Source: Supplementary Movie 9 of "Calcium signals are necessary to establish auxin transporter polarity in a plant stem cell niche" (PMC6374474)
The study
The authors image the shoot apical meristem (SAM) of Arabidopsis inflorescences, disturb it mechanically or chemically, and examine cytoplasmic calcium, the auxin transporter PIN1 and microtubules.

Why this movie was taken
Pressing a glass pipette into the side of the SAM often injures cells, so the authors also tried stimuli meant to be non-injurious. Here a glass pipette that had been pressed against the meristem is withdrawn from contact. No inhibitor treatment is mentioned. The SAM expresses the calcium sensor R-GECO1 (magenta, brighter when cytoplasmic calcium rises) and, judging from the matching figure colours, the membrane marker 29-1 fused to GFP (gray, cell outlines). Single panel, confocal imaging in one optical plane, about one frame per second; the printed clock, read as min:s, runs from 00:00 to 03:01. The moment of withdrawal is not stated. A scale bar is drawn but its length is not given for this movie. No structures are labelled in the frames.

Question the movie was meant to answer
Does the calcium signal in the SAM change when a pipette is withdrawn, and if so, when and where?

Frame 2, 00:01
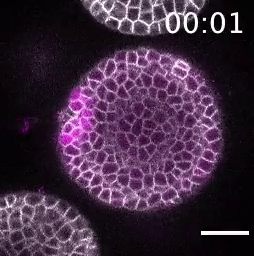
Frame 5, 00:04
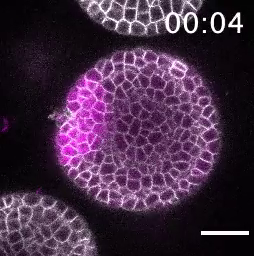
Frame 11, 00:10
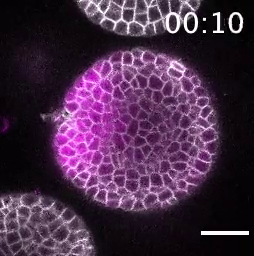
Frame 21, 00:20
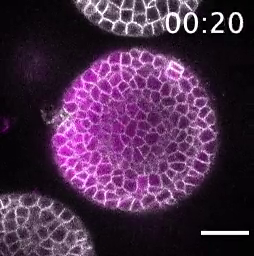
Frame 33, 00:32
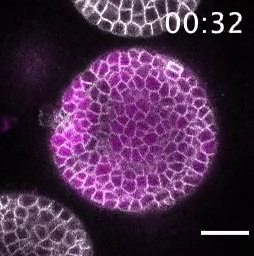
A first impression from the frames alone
The cells that fire within the first second seem to be about the same cells that later hold calcium high. The roughly ten-cell patch bright in R-GECO1 at 00:01 matches, in depth and extent along the flank, the patch that stays bright behind a sharp edge from about 00:31 to 00:54, though the later patch is slightly larger. Cells recruited between about 00:01 and 00:10 give only a short pulse and drop into the trough. This suggests two classes of response: cells strained or injured directly, with sustained calcium entry, and relayed cells, with entry that shuts off. If so, the first frame predicts each cell's later behaviour, and the lasting patch would map the zone of direct stimulation. The match is by eye on a drifting tissue, and the classes are inference.

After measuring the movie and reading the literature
First cells to fire keep calcium high longest
When a glass pipette is pulled off a plant shoot tip, the cells nearest the contact fire first and stay high in calcium longest, but the bright patch shrinks steadily inward, so its match to the first-second patch holds only at some moments and does not by itself show two kinds of cell.

The test that would settle the idea, a dye marking ruptured cells or a strain map with faster imaging, cannot be run from these files. What follows is pattern, not cause.

Pulling a pipette off the flank of the meristem starts a calcium wave at the contact. The first reader saw that cells bright at one second look like those still bright half a minute later, and proposed two kinds of cell, directly hit and relayed.

The match is real in this one movie. Thirteen cells are raised at 00:01; 12 of them are exactly the early cells still above half-maximum at 45 s. It depends on the cutoff: of 19 cells lasting to 30 s, 12 were lit at 00:01.

The stronger reading is weaker. The lasting patch has no fixed border; its edge withdraws from about 41 px to 21 px from the contact between 24 and 75 s. Durations fall with onset, and 10 of 34 early cells are intermediate. When the pipette is pressed in (Movie 7), the patch at 44 s is about twice the first lit area, and pixels lit at 2 s last almost as long as the first. After laser ablation (Movie 8), the first lit area reaches 72 px, the lasting core 36 px and shrinking, although the time since ablation is unknown. So the two patches are nested rings whose overlap depends on when one looks.

Several results count against a purely graded response. Mixture fits prefer more than one component and the edge is steep at a given moment; a source about one cell in radius improves the front fit; and when inhibitors block the wave, the paper shows a local patch still bright at 00:50. That patch is faint or absent at 00:01 under BAPTA, so the first second does not define it either. I put the graded reading at 60% and two classes at 35%. Debris and rising green in two contact cells hint at injury, which is inference.

The paper already reports the dark crescent and that nearest cells dim last, and prints frames of this movie. Longer calcium near wounds is known in roots, and first-frame calcium marks damaged membranes in flies.

One detail goes slightly further. Loss begins in a ring and then reaches cells on both sides: 12 of 12 ring cells fall at 23-27 s, while 19 of 22 inner and 46 of 49 outer cells fall after 29 s, with the same shape in Movies 7 and 8. Steady GFP argues against a focus artefact. I do not claim synchrony, because a fixed delay fits the ring cells too. Overall this is a sound but mostly expected result.

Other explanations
1. TWO CLASSES, direct stimulation or injury against relay (first reader). About 35%. For: 12 of 13 first-lit cells last; steep edge; mixture fits; allowed source radius; Movie 8 core edge slows near 30 px; onset keeps a link to duration at fixed distance (partial -0.28 to -0.68, depending on centre); local patch that survives wave block in Fig. 3g-j and Supplementary Fig. 7a-d. Against: intermediate durations, moving edge, Movie 7 cells recruited at 2 s that last, Movie 8 core far smaller than its first lit area. In the BAPTA figure only a faint spot is visible at 00:01 and the patch appears by 00:15, so even there the first second does not define it. Incomplete inhibition of one graded response would look the same.

2. INJURY OF A FEW CONTACT CELLS, neighbours graded. Compatible with the best explanation. For: debris at the contact from frames 2-5; green rises in contact cells 108 (108 to 134) and 117 (86 to 105). Against: of 14 cells checked, most others, including long-lasting 132, 127, 81, 71 and 92, stay flat.

3. DISPLAY OR TRACKING ARTEFACT. Under 5%. Drift about 11 px, removed; order holds at 35, 50 and 65% thresholds (rho -0.92, -0.88, -0.87); GFP steady; similar in Movies 7 and 8.

4. PIPETTE AUTOFLUORESCENCE. Rejected: signal fills cells and spreads, while the tip is a separate spot that leaves.

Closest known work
NEAREST: PMC6374474, the source (opened, passages). Same tissue and experiment: dark crescent, nearest cells last to dim. New here: per-cell onset against duration, the steady inward retreat, and fall times that lengthen both ways from a ring.

PMC12187931 (opened, passages): root; states that wound calcium is highest and longest closest to the wound, citing earlier work. Same rule, different tissue; no first-frame comparison seen.

PMC8476025 (opened, passages): fly epithelium; takes cells with raised calcium in the first frame after laser wounding as the membrane-damage zone. Same logic as the two-class idea, at millisecond scale; I did not see duration used.

PMC9586480 (opened, passages): wound glutamate front in Arabidopsis follows r proportional to t^0.5; diffusing amino acids proposed to drive calcium waves. Similar decelerating shape, different tissue.

PMC3629559 (search result only, not opened): calcium flash several rows from a fly wound.

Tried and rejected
Ring synchrony independent of onset: tested and dropped. Automatic inner edge from 6 px failed on contact cells; redone from 14 px with three centres and three sectors. Constant-speed front fits worse. Mixture models not decisive because short durations pile up near 20 s. Partial correlations change with assumed centre. Movies 10, 11, 12 not usable. In Movie 8 the time from laser to first lit frame is unknown, so that comparison is weak. Not possible here: membrane-rupture dye, strain map, sub-second imaging.

